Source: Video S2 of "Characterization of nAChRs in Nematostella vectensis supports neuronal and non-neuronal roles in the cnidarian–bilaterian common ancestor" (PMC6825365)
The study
The authors catalogue acetylcholine receptor genes in N. vectensis, map where they are expressed, and film live polyps given acetylcholine, nicotine or blocking drugs to test what acetylcholine signalling does in this animal.

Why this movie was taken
It is a closer view (10× magnification) of live polyps given 10 mM acetylcholine with no blocking drug. Polyps were left in a depression slide until most had extended their tentacles, recorded for a baseline, and then the drug was added to the slide. The label "Acetylcholine added" marks the addition. The image is greyscale, apparently transmitted light, with no fluorescent marker; single panel. The caption gives 7 frames per second, but it is unclear whether this is capture or playback speed; many frames in the file are repeats. No clock or scale bar is visible in the frames supplied. Genotype and the exact age of these polyps are not stated.

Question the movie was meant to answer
Does the shape or movement of the polyps, including their tentacles, differ before and after acetylcholine is added, and if so where, how and when?

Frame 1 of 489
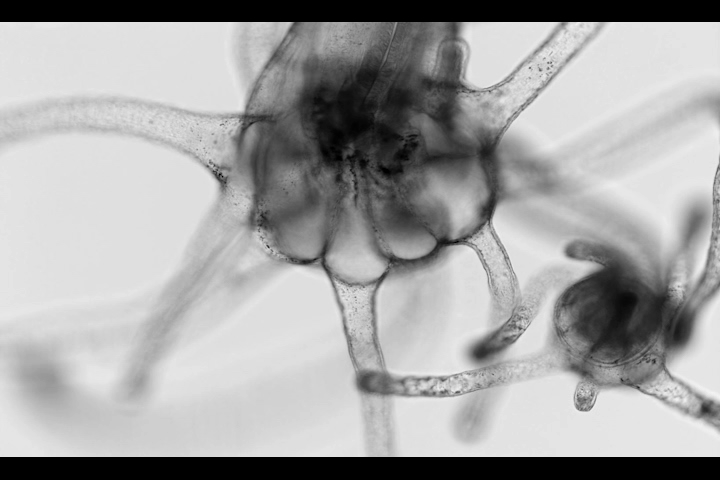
Two *Nematostella* polyps are in view, a large one cut off by the edge of the field and a smaller one seen nearly end-on, and both are relaxed and inflated. Each polyp is a two-layered sac around a water-filled gut cavity that continues into its hollow tentacles. That water serves as the skeleton: with the mouth closed, ring muscle squeezes it and lengthens the body or tentacles, while longitudinal muscle shortens them. In this species, other work places the tentacles' longitudinal muscle in the ectoderm, and the body's retractor muscles in the gut-lining folds called mesenteries. A diffuse nerve net coordinates both.

In the large polyp, the clear chambers between the mesenteries bulge outward and open into tentacle bases, so fluid fills the head. Its tentacles are long, thin-walled and translucent, several running out of view, as expected when longitudinal muscle is slack. The smaller polyp also holds several tentacles out; its short stubs may be young or partly contracted tentacles.

Acetylcholine excites muscle in many bilaterians, but its role in cnidarians is less settled. Adding it tests whether these tissues respond, and whether tentacles and body respond alike. No addition label is showing, so I take this as baseline; a single frame cannot reveal spontaneous movement.

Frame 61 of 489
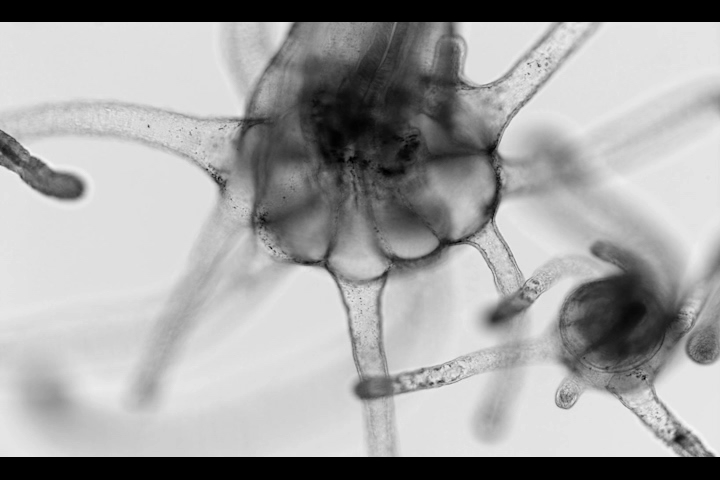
Before any acetylcholine label appears, the polyps already move individual tentacles while their bodies stay inflated. One tentacle, its base out of view, sweeps down beside the large polyp's outstretched tentacle, then its tip draws back slightly. Beside the smaller polyp, another tentacle swings its rounded tip away from the head and partly into focus. Such bending probably comes from longitudinal muscle shortening along one side while the opposite side stays slack; some of it could be passive, since the smaller polyp also shifts a little as a whole.

The large polyp's gut chambers and tentacle bases keep their shape, so there is no sign of a general pressure change or body contraction. The moving tips look dense and granular, consistent with the packed stinging cells known there, though the incoming tentacle may also be partly contracted.

This baseline matters: isolated bending cannot by itself count as a drug response, whereas coordinated shortening of many tentacles would stand out.

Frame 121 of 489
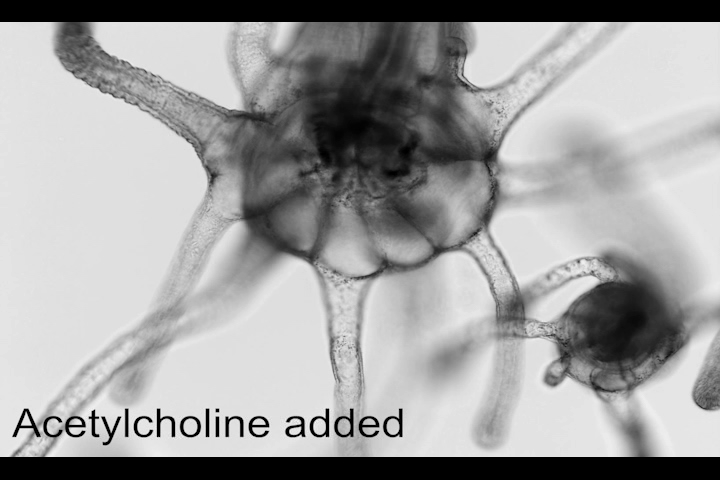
Soon after acetylcholine is added, one tentacle of the large polyp contracts along its length. In the first image bearing the label it is still smooth, translucent and arched out of view; in the next its wall is dense and pleated crosswise, and its outer part bends sharply. Crosswise pleats are what a shortening longitudinal muscle layer should produce, as the epithelium attached to it buckles and its cells crowd together. The drug may act on the muscle directly or through the nerve net; the movie cannot separate these.

The response is not yet general. The neighbouring tentacles stay mostly smooth and extended, and the large polyp's gut chambers remain inflated though slightly reshaped. Uneven drug arrival could explain this, but so could a spontaneous contraction. The smaller polyp's tentacles swing and its head shifts, which may partly reflect fluid stirred by the addition.

The dark tentacle tip seen in baseline may have been this same tentacle curled back, so it should not be counted as a separate tentacle.

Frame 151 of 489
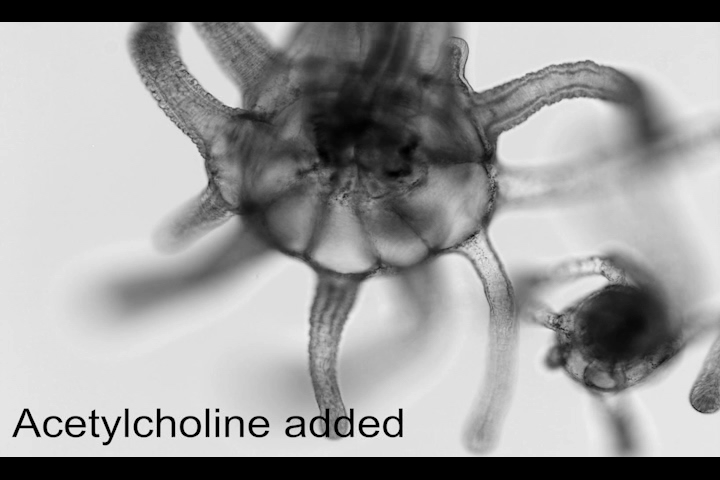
Contraction has now spread to most of the large polyp's visible tentacles, making a chance spontaneous bend a much weaker explanation for the first one. Several become shorter, denser and finely pleated almost together. The clearest is a pale tentacle on the side away from the smaller polyp: its whole length was in view, and it collapses to a dark stub little more than a third as long. Elsewhere tips that lay outside the field are pulled into view, and in one tentacle the base darkens before the outer part follows.

A stout wall now surrounds the lumen, with the outer surface crumpled, as expected if ectodermal longitudinal muscle shortens and bunches the epithelium. The displaced water probably returns to the gut cavity.

Two neighbouring tentacles on the side facing the smaller polyp stay extended, one clearly smooth, so the response is not all-or-none across the animal. Uneven drug arrival or local excitation could explain this. The gut chambers remain inflated, so strong body contraction is not evident. The smaller polyp's longest visible tentacle loses most of its visible span, but its tip is out of focus, so shortening cannot be separated from tilt.

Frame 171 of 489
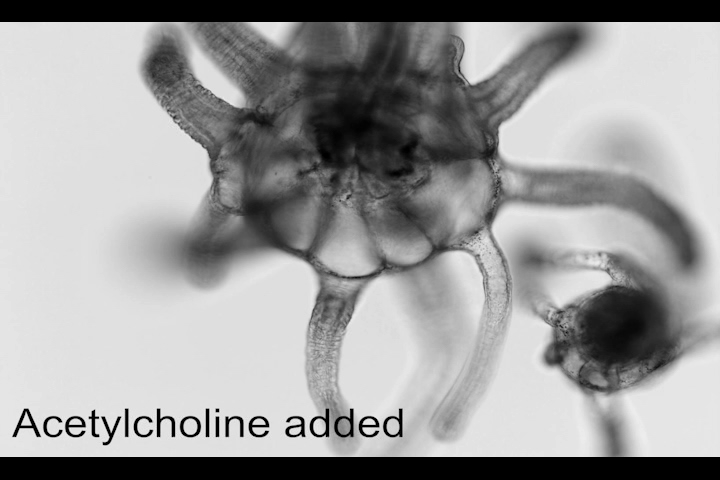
Contraction now reaches one of the two holdout tentacles, so the large polyp's tentacles respond at different times. Pale and running out of view at first, this tentacle becomes shorter and denser, with its whole curved length in view. Its longitudinal muscle probably shortened in one burst, although it lies out of focus and tilt may exaggerate the change. A rounded tip near the smaller polyp vanishes during the same burst; it may have been this tentacle's folded-back end.

Tentacles that had already contracted keep moving: one on the opposite side draws its tip into view, while the pleated one beside the former holdout swings its outer part outward. Uneven shortening around each tentacle could cause this bending, so the drug has not locked them rigid. The far-side stub next to the first responder stays short.

The other holdout remains long, bending inward and showing only faint cross-striation, perhaps early shortening. The large polyp's gut chambers stay inflated, still arguing against strong body contraction. The smaller polyp keeps its shape and its thin, pale tentacle, so it shows no clear response yet; drug arrival or sensitivity may differ.

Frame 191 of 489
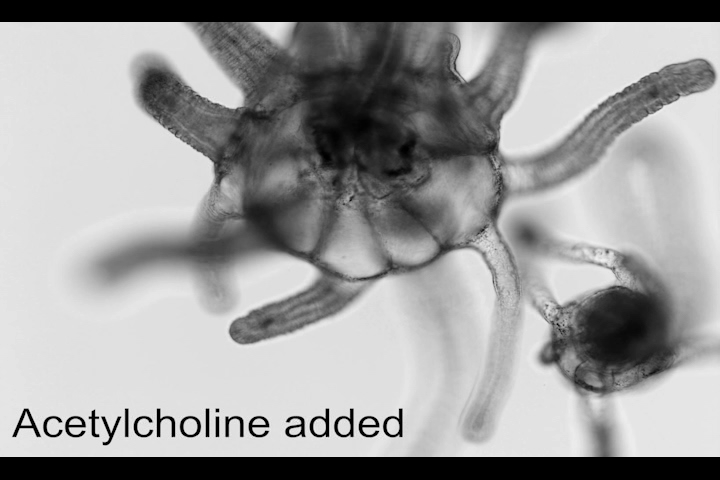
The large polyp's tentacles are repeatedly bending and shortening rather than settling into one contracted state. The tentacle nearest the smaller polyp first swings upward and reaches out of view, its wall now visibly pleated; it then pulls back until its blunt tip is in view. Pleating in sharp focus confirms that its longitudinal muscle is shortened, not merely tilted.

On the underside, a tentacle that was already pleated becomes shorter and denser while swinging outward, then mostly keeps that length. Its longitudinal muscle evidently had shortening in reserve, and stronger pull on one side probably adds the bend.

Recovery has also begun. The far-side stub, one of the early collapses, pales and lengthens by about a third, as expected if its muscle slackens and gut fluid refills the lumen, though a change of tilt may add to this. The drug is still present as far as the movie shows, so contraction need not last as long as exposure.

The remaining holdout stays long and translucent, so its faint striations have not led to clear shortening. The gut chambers stay inflated and the smaller polyp barely changes, so the visible response remains mainly in the large polyp's tentacles.

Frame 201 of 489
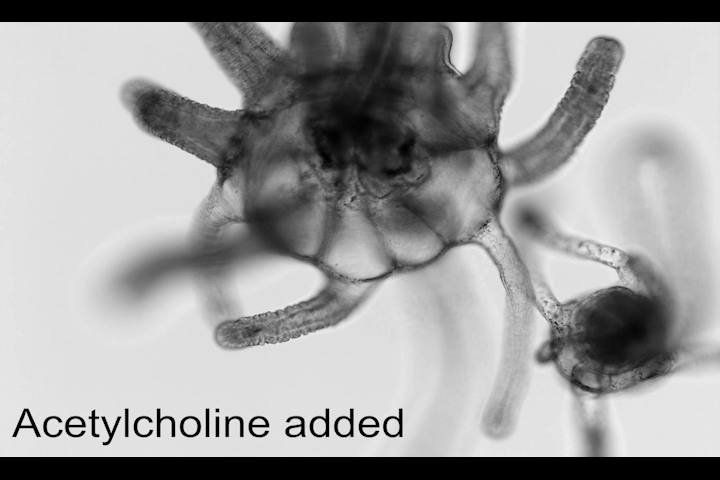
The tentacle nearest the smaller polyp keeps contracting. It loses roughly a fifth of its visible length, thickens and darkens, and its outer folds deepen as it curves toward the mouth end of the large polyp. Shortening and widening together fit longitudinal muscle pulling against fluid in the lumen. Some of that fluid may be pushed into the gut cavity, and some may remain and swell the tube. The curve suggests stronger pull along its inner side, although tilt could exaggerate the shortening.

The far-side tentacle does the opposite: it lengthens by nearly half again, with a pale, thin wall. Relaxation in one tentacle therefore runs beside contraction in another of the same animal, so the two are not driven by one whole-animal signal alone.

Other tentacles mostly change posture. The pleated underside tentacle swings slightly outward without clearly shortening, so its sharper folds may partly reflect better focus.

The holdout swings toward the smaller polyp but stays long and pale, showing movement without sustained shortening. The gut chambers stay inflated, and the smaller polyp shows no clear contraction, so the same exposure still produces a selective response.

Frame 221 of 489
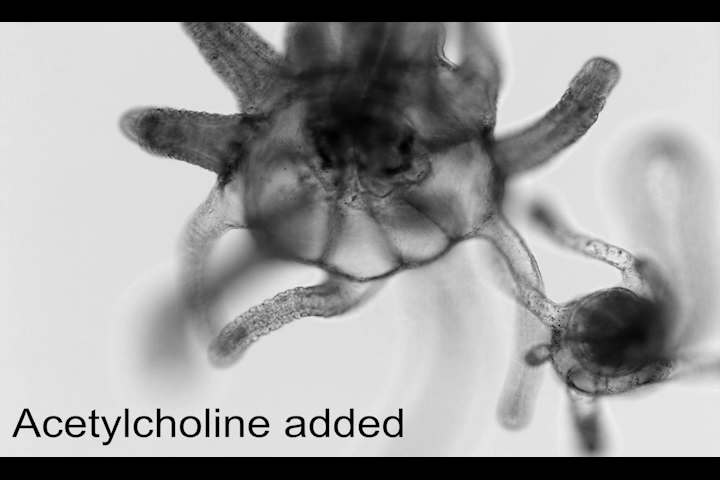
The large polyp's contracted tentacles are changing posture while staying short, so sustained shortening and ongoing bending coexist. The underside tentacle swings its outer part away from the head and bends near its base without clearly shortening. Its wall now looks cobbled because focus has reached the surface, where bunched ectoderm bulges between folds. On the opposite side, a stout tentacle and a blurred one swing in the same direction. Unequal longitudinal muscle tension probably drives this, though a slight tilt of the head could contribute. The tentacle nearest the smaller polyp lowers and shortens by about another quarter.

The holdout bows toward the smaller polyp at nearly unchanged length. The far-side tentacle beside the stout one also bows outward and is pale, but it is no holdout: it had collapsed with the first wave and has since regained about three quarters of its earlier visible length. Its faint cross-striations are probably what remains of the pleating.

The smaller polyp briefly draws one dark tentacle tip inward, then partly re-extends it, a movement too modest to separate from baseline. The large polyp's gut chambers remain inflated.

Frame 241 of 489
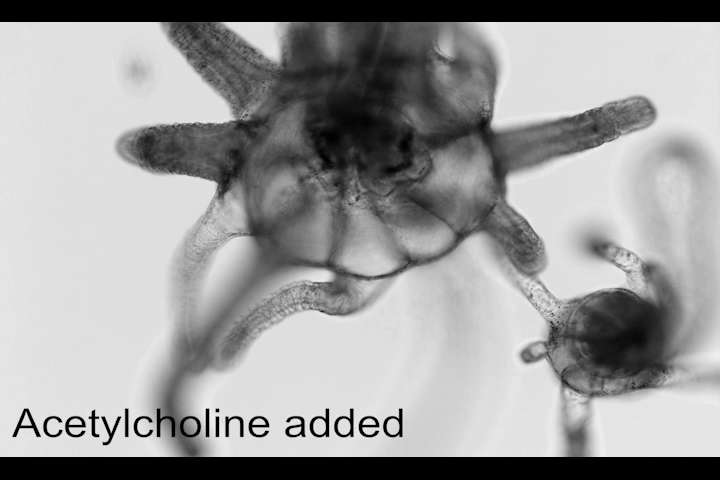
The large polyp's holdout beside the smaller polyp now contracts fully, so its long delay was not an inability to respond. From one image to the next it collapses from a long, pale tube into a short, dark, blunt stump, losing about 70% of its visible length. The pale rounded tip beside the smaller polyp disappears at the same time and was its far end. Its longitudinal muscle likely shortened almost along the whole length, bunching the wall and driving lumen water back into the gut cavity; drug reaching a threshold locally, or nerve-net input, could explain the timing.

The already contracted neighbour straightens and swings toward the smaller polyp without shortening further. A blurred tentacle on the underside, drawn in during the first wave, comes into focus and now reaches out of view; its visible span grows by at least a quarter, so it is probably re-extending as well as swinging. The far-side tentacle that recovered earlier stays long.

The smaller polyp draws one tentacle toward its head, its clearest shortening yet, although its defocused tip leaves tilt possible. The large polyp's gut chambers stay inflated.

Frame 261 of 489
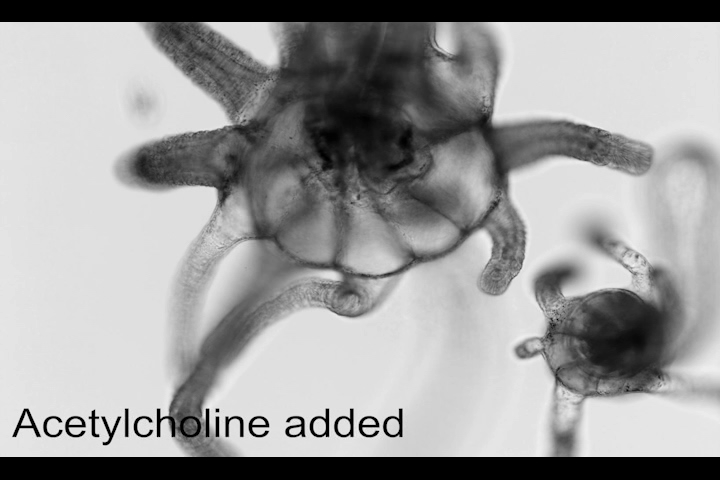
The smaller polyp now shows its first convincing tentacle contraction, so the response is no longer confined to the large animal. Its pale, thin-walled tentacle, which had reached toward the large polyp, becomes a short, dark stub and then hooks over with its tip out of focus. Tilt exaggerates the shortening, but the thickened, darkened base fits longitudinal muscle bunching the wall and expelling lumen water. The tentacle overlapped the large polyp's newly contracted one, so touch could have triggered it instead of acetylcholine. Its other tentacles change little, repeating the tentacle-by-tentacle pattern.

In the large polyp, that recently collapsed tentacle curls inward, looks slimmer and is about half as long again, so partial relaxation is already likely, although turning into the focal plane may add to it. Its neighbour bows toward the smaller polyp at nearly constant length; stronger pull along its concave side probably bends it. The recovered far-side tentacle stays long and pale, and the gut chambers remain inflated.

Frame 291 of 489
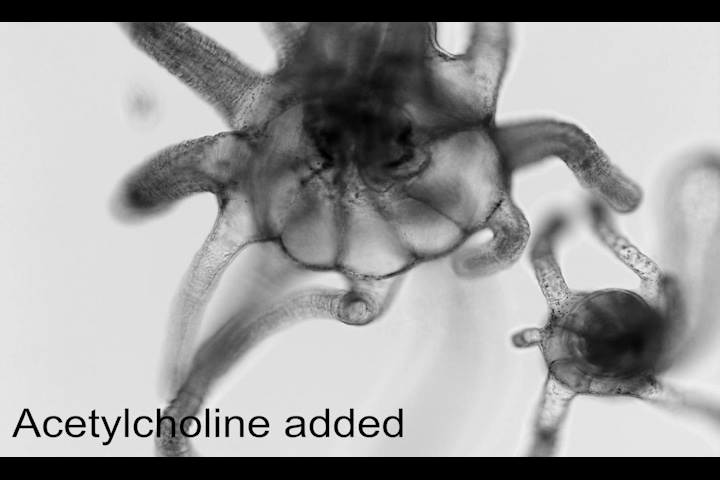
Contracted tentacles in both polyps are beginning to re-extend while they bend. In the smaller polyp, the hooked tentacle uncurls toward the large polyp, and its base becomes longer, paler and smoother. Its longitudinal muscle has probably relaxed enough for gut fluid to refill the lumen, although its blurred tip means part of the apparent lengthening is a change of tilt. The earlier short stub was therefore a transient state, not lasting contraction. Its spotted neighbour also reaches farther outward.

In the large polyp, the recently collapsed tentacle curls into a tight hook beneath the head yet lengthens by about a quarter, while the one beside it kinks at mid-length, its outer part staying fairly straight. A stout tentacle on the opposite side bends the same way and lengthens slightly, its base starting to pale. The head barely moves, so uneven longitudinal muscle tension explains the bends better than whole-body tilt. Part of each tentacle can therefore still pull while another part slackens. The recovered far-side tentacle stays long, and the gut chambers remain inflated.

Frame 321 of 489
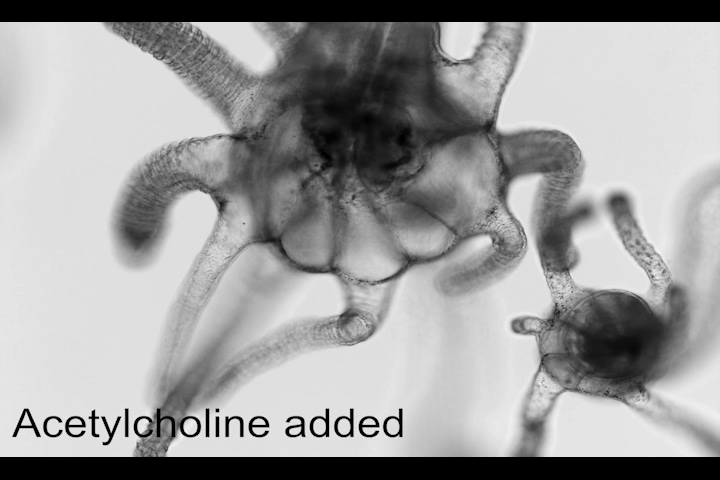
The large polyp's tentacles keep bending, and they are now lengthening as they do so, on both sides of the head. The one nearest the smaller polyp folds steadily until its outer half hangs almost at a right angle to its base; pleats remain along the bent part, but its traced length grows by about a seventh. The stout tentacle opposite curves its tip down the other way, grows by about a third and clears at its base. Mirror-image bends around a nearly still head favour uneven longitudinal muscle tension within each tentacle over head rotation. The tightly hooked tentacle opens slightly and lengthens, and the underside one drops from its base, pales and extends beyond its earlier contracted length. Muscle relaxation with fluid refilling the lumen would explain this, though the stout tentacle's tip was tilted out of focus before.

The folding tentacle crosses the smaller polyp's tentacles, yet neither collapses. One stays extended behind it, while the spotted one swings away and straightens. This weakens touch as the trigger of the earlier contraction, though overlap does not prove contact.

The recovered far-side tentacle stays long, and the gut chambers stay inflated.

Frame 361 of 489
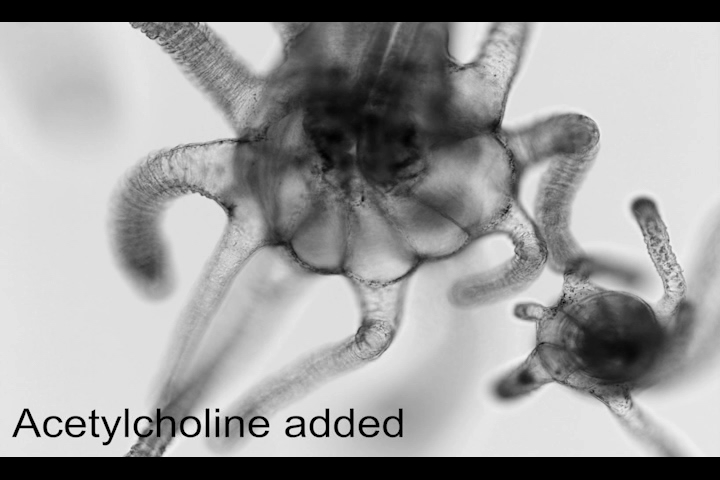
Another of the smaller polyp's tentacles now contracts, the one on the side away from the large polyp. At first it runs long and translucent out of view; it then collapses to a short, dark stub and stays that way. Longitudinal muscle probably shortened it and bunched its wall, although its blurred tip means tilt exaggerates the loss. None of the large polyp's sharply visible tentacles reaches this one, which further weakens touch as a general trigger. A blurred shape passes below, so contact is not excluded.

The smaller polyp's other tentacles do not follow. The one facing the large polyp folds its outer part down over its base, while the spotted one stays extended and straight. Its head outline hardly changes, so the pull seems confined to the tentacle.

The large polyp meanwhile goes on recovering. Its folded tentacle tightens its bend but lengthens by about a quarter, the stout one opposite lengthens by a similar amount with a clear, smooth base, and the underside one now runs out of view. The hooked tentacle opens further. Outer parts stay pleated, so muscle tension has eased unevenly along each tentacle. The recovered far-side tentacle stays long, and the gut chambers remain inflated.

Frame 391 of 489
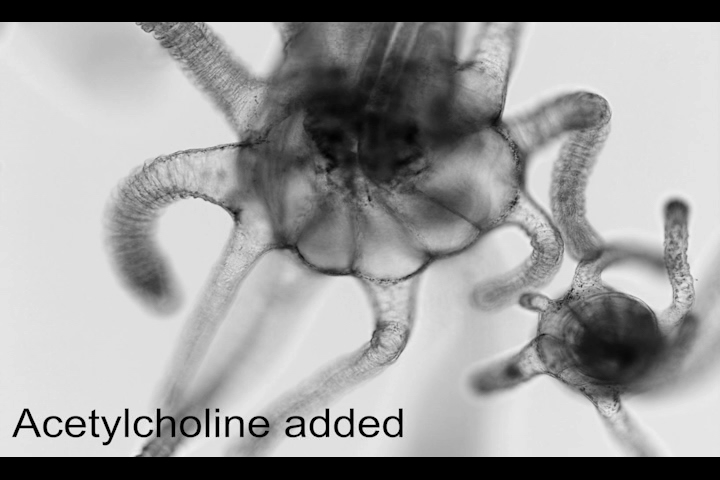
The smaller polyp's tentacles are now re-extending, so its latest contraction is transient too. The stub that had just collapsed lengthens by roughly a third and pales near its base, while the tentacle facing the large polyp changes from a short, dark, folded-over end into a longer, thinner arch reaching the spotted one. Longitudinal muscle has probably eased, letting gut fluid refill the lumens, although both outer parts are blurred and tilt may add to the lengthening. No washout is indicated, so receptor desensitization, acetylcholine breakdown or a normal contraction-relaxation cycle could each explain recovery. The spotted tentacle simply swings upright at similar length.

The large polyp recovers alongside it, now more slowly. Its folded tentacle lifts its bend outward, its base clears, and it gains a little length although the outer half stays pleated; the stout tentacle opposite does the same. The head shifts slightly the same way, so the small displacements of the hooked and underside tentacles are partly passive. The recovered far-side tentacle stays long, and the gut chambers remain inflated.

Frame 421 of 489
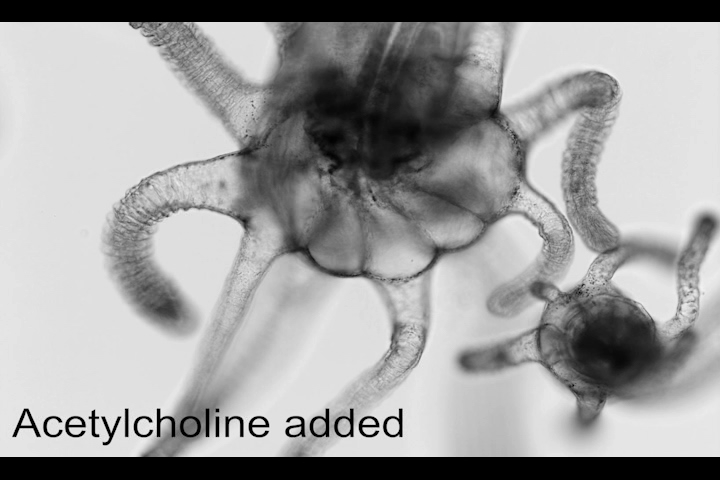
The smaller polyp contracts yet another tentacle, the one opposite its arched tentacle. It stays long, pale and out of view for most of the interval, then becomes a short, darker stub with a blurred tip. Longitudinal muscle probably shortened it, though tilt toward or away from the focal plane exaggerates the loss. No sharply focused tentacle from the large polyp touches it, whereas the large polyp's folded tentacle overlaps the arched one, which stays extended. This again favours drug exposure or internal nervous input over touch, but spontaneous contraction remains possible.

The stub that was re-extending straightens and lengthens slightly further as its neighbour collapses, so contraction and recovery coexist in one polyp. The tentacles are therefore cycling separately, and recovery does not mean that the whole animal has stopped responding.

In the large polyp, the underside tentacle's sharp kink opens into a gentler bend, consistent with partly eased muscle tension, and the folded tentacle gains perhaps a tenth in length. Much of the other tentacle movement follows a small head shift. The recovered far-side tentacle stays long, and the gut chambers remain inflated.

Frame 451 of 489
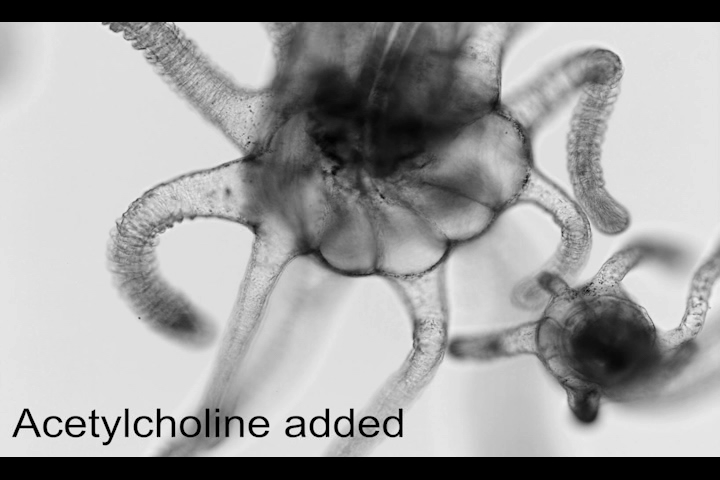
The large polyp's tentacles now mostly hold the partly recovered state they have reached: bases clear and smooth, outer parts still pleated. Their traced lengths change little, apart from a slight gain in the stout tentacle. The head turns slightly and carries the tentacles round as a set: those on opposite sides move in directions expected from rotation, with their bends nearly unchanged. Slight body bending or water movement could turn it. The remaining pleats suggest that longitudinal muscle keeps some tension in the outer parts, while the gut chambers stay inflated and the far-side tentacle stays long.

The smaller polyp's head barely moves, so its tentacle movements are more likely its own. The most recently contracted tentacle stays a short, dark stub; its tip comes into focus, supporting real shortening rather than tilt alone. It twitches slightly without re-extending. Its re-extending neighbour reaches only a little farther, and the spotted tentacle leans outward and out of view, still slender. Contraction in one tentacle thus continues beside recovery in another.

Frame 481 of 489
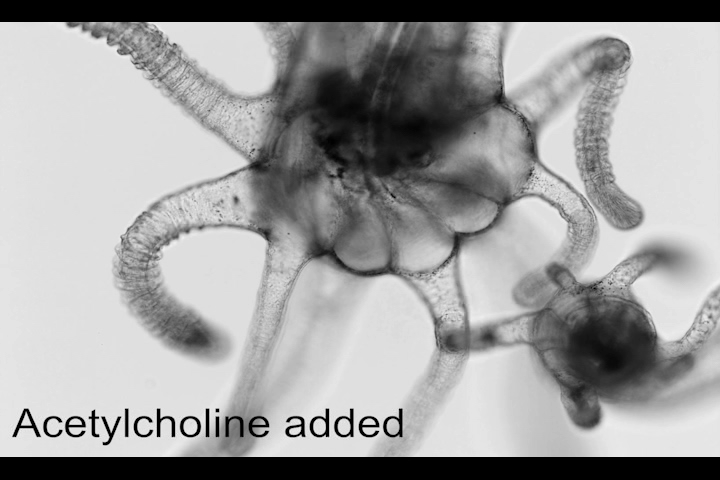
The large polyp's tentacles keep their partial recovery through the last part of the movie, and most of their movement follows a small drift of the head toward the smaller polyp. The two that can be traced from their shortest state, the folded one and the stout one opposite, are now about two to three times as long; bases are clear, while pleats persist farther out, consistent with longitudinal muscle still holding some tension there. The underside tentacle opens its bend further. The gut chambers remain inflated.

In the smaller polyp, the shortest stub lengthens slightly and pales at its base, probably as its muscle eases and gut fluid re-enters. The tentacle that had collapsed before it and since re-extended comes to overlap the underside tentacle, yet neither collapses, again weakening touch as a trigger.

Overall, acetylcholine is followed by uneven tentacle contraction that largely reverses in both polyps, at different times in different tentacles, without obvious contraction of the visible body. With no blocker or water-only addition here, the movie cannot identify the receptor, separate muscle from nerve action, or exclude disturbance by the addition.

